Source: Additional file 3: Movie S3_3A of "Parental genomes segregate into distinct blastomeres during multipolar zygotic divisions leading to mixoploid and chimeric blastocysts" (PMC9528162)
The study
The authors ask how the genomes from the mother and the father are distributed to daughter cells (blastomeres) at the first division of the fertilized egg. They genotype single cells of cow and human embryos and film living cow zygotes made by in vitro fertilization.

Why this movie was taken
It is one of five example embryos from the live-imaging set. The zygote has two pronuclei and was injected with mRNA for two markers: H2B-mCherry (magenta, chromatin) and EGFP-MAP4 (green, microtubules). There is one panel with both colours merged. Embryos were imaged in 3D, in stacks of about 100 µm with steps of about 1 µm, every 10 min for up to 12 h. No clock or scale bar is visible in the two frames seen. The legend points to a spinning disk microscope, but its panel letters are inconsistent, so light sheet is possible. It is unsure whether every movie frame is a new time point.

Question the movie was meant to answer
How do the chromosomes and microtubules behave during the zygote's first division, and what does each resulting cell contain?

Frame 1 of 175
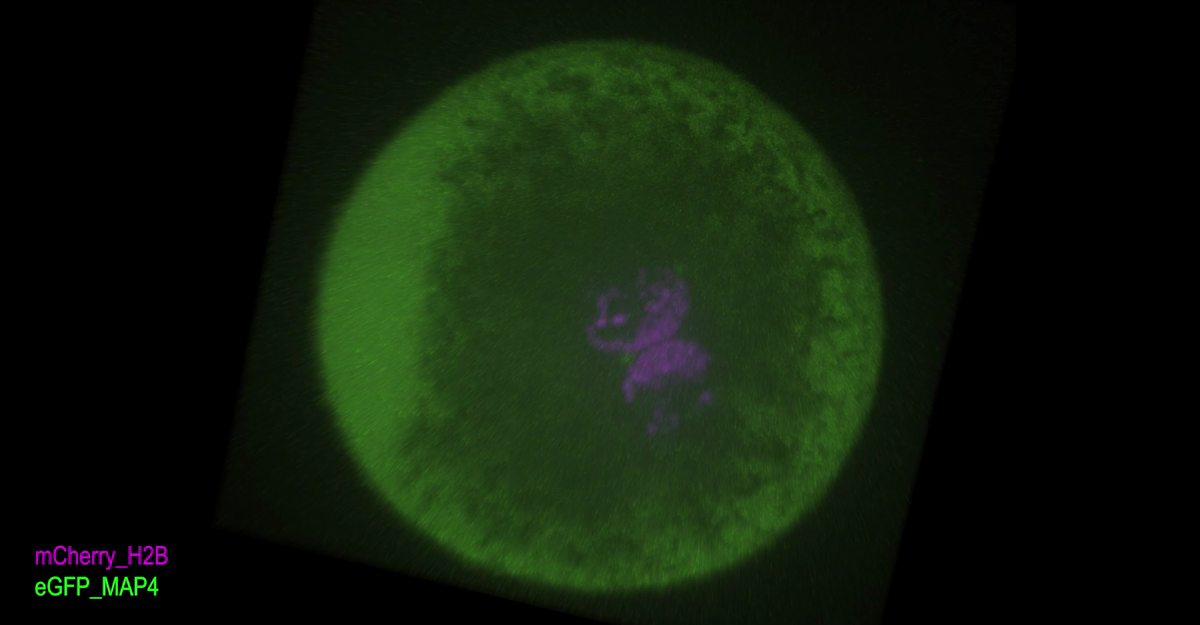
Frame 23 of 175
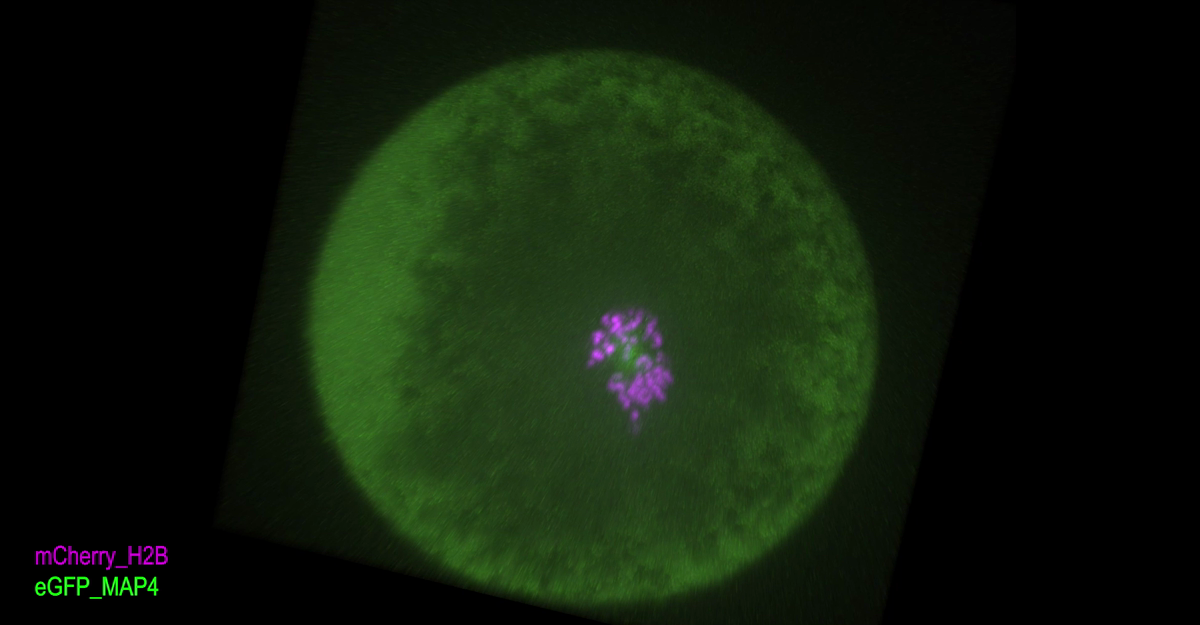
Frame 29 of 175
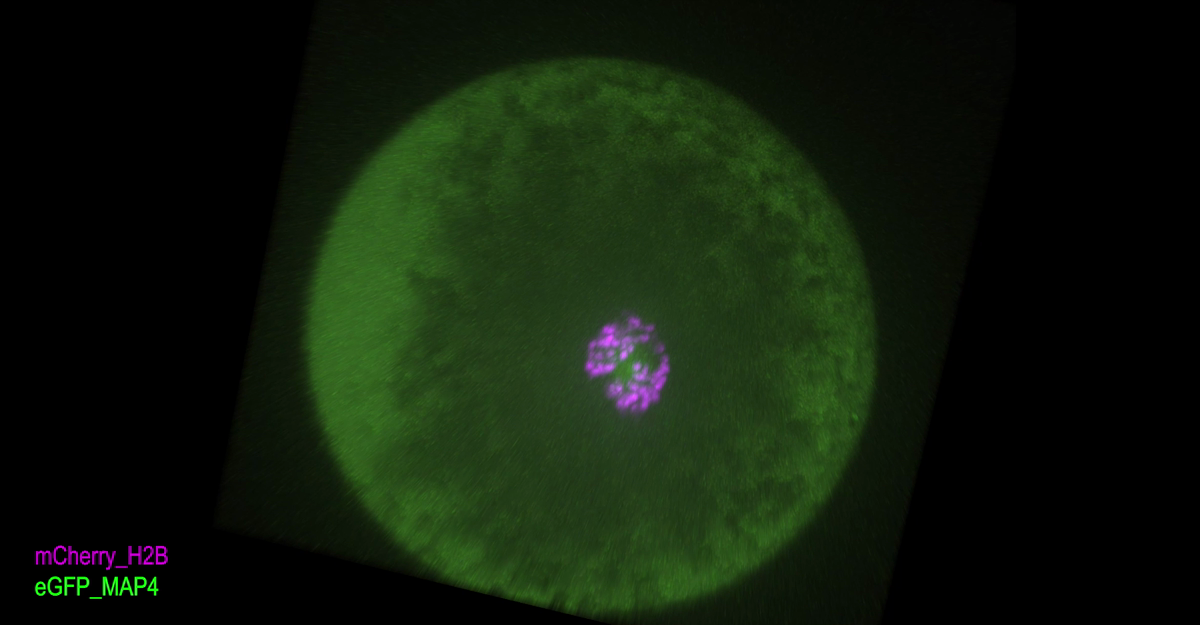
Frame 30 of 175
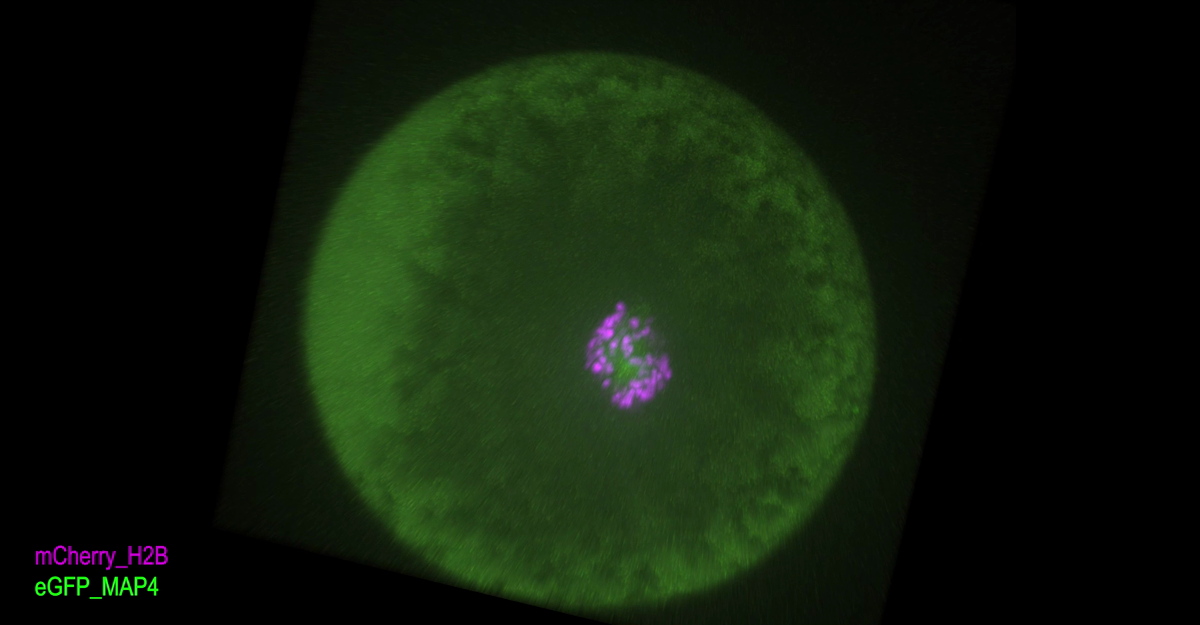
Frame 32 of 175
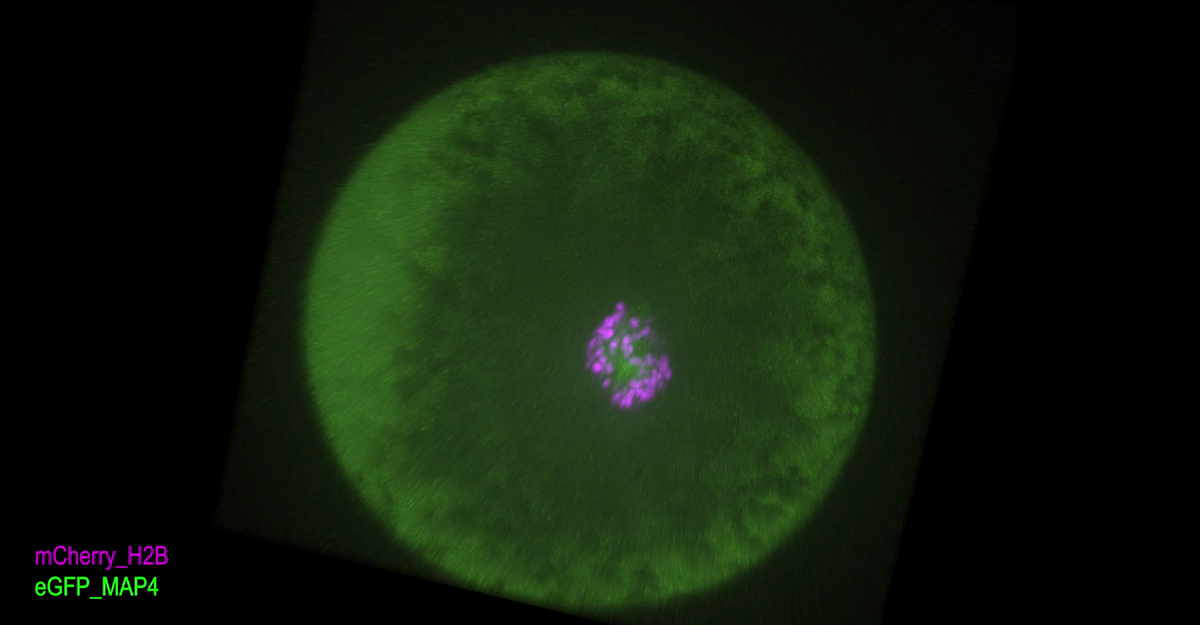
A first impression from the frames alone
A broad, bright, smooth cytoplasmic cap on one side gradually dissolves during mitosis. Seen: one flank holds a thick crescent of smooth, bright MAP4 background with a sharp, ragged inner border against the dim granular interior. The other flanks have only a thin, mottled rim. The cap is strong through prometaphase, weakens through metaphase and is nearly gone by late anaphase, while other rims change less. The notes mention possible lipid scatter but not this polarity or its loss. Inference: this could be a lipid- and organelle-poor domain that mixes with the interior as mitotic cytoplasm reorganizes. It could also be a relaxing lipid displacement left by centrifugation, often used on opaque cow zygotes but not stated here. If it is a real polarity, the two blastomeres could inherit different cytoplasm as well as different genomes.

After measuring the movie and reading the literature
One-sided smooth cytoplasm shrinks as cow zygote divides
In one of five filmed cow zygotes, a smooth, bright crescent of cytoplasm on one side shrinks from its inner edge during the first division while the egg's interior brightens; mixing of two kinds of cytoplasm is the likely but untested reason.

What cannot be settled here comes first: no lipid, mitochondrial or inert marker was imaged and only rendered projections are available, so what the cap is made of, and whether it truly mixes in 3D, is untested. The pattern was seen in 1 of 5 fluorescent movies.

A cow egg is packed with lipid and other organelles; a soluble fluorescent protein should look brighter where these are scarce. In this zygote the green MAP4 background forms a thick, smooth crescent on one side, with a thin mottled rim elsewhere and a dim interior. The first reader saw this correctly.

The movie holds about 40 distinct images. At the start the rim is 96 grey levels on the cap side and 72-78 elsewhere, the interior 58, and the cap has about half the texture of the opposite rim. The cap then shrinks from its inner edge: depth falls from 0.43 to 0.25 of the radius by frame 129, bright area from 12% to 4% of the embryo. Loss is about six times faster after roughly frame 60 than before. Bright tongues and dark patches break up the border. The interior brightens from 58 to 69 and whole-cell signal does not fall, which argues against simple bleaching. In-plane rotation is under 2 degrees; tilt out of the plane was not tested.

The best reading, at about 60%, is that an organelle-poor peripheral zone, thicker on one side, is mixed into the granular interior during mitosis. Two of four sister embryos have such a bright zone as a complete ring. Contrast falls before cleavage in one (S4), but rises in the other (S7); and in S4 the rim brightened as well. Also against it, the interior of this embryo brightens from the very start, before the fast cap loss, and spindle glow may contribute. So neither the polarity nor its loss is general.

Centrifugation is not mentioned for zygotes in the passages read of the Methods or of the cited protocol. Unequal inheritance is weakened, because most of the cap is gone before the furrow.

Figure 3A shows the crescent and its loss without comment. The nearest known result is the human cytoplasmic halo, which ends as granules return to the cortex; mouse zygotes redistribute mitochondria in first mitosis. What is left as possibly new is narrow: an off-centre smooth zone in one cow zygote that lasts into mitosis and goes around metaphase-anaphase. A lipid dye with an inert dextran in several zygotes would decide it.

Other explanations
1. Optical: scattering and depth attenuation dim the deep interior, and rounding or out-of-plane tilt changes the rendered section, about 20%. For: projection data, cap angle drift late, tilt not tested. Against: stable outline and in-plane texture, different texture inside the cap.
2. Real MAP4 or microtubule enrichment lost in mitosis, about 7%. Against: smooth, non-fibrous cap. Not excluded.
3. Uneven illumination, bleaching or display scaling, about 5%. For: one background patch changed. Against: the cap fades on one side while the whole-cell mean rises slightly; rims in two other embryos are complete rings; the border is ragged and recedes. The figure legend says spinning disk for panel A, which has no side-entering sheet.
4. Relaxation after centrifugation, about 4%. Against: not mentioned for zygotes in the Methods passages found or in the cited protocol's passages read. Unreported handling is not excluded.
5. Deposit at the injection site, about 4%. Against: injected volume about 0.5% of the zygote; the cap covers about 12% of its imaged area.

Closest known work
Nearest: PMC8620661 (opened, passages): human zygotes; halo in 96% of transferred embryos; granules gather centrally, then return to the cortex and the halo disappears; in example videos it starts opposite to, or on the same side as, the cytoplasmic wave. Same: a clear peripheral zone lost as granules return. Differs, and left as possibly new: cow, fluorescent background, and loss timed against chromosome stages, in one embryo.
PMC12339001 (opened, passages): mouse zygote mitochondria gather round the spindle at metaphase and partition evenly. Related question; different marker, species and pattern.
PMC8563290 (opened, passages): the same bovine MAP4 method; no cap noted in the passages read.
PMC10217358 (opened, passages): fixed bovine lipid droplets by stage; no one-sided cap in the passages read.
PMC5945782 (abstract only): bovine live imaging; dark lipid-rich cytoplasm noted.

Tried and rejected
Net bleaching or global gain change: whole-cell mean rises slightly. In-plane rotation: -1.7 degrees in total. Repeated frames: one frame used per distinct image. Cap as a constant of the method: absent in S4, S5, S7. Centrifugation: not found in the passages read. Mitotic mixing as a general rule: S7 ring does not lose contrast. Unequal inheritance of the cap: mostly gone before the furrow. Not run: out-of-plane tilt, signal balance, interior measured with the whole spindle masked.

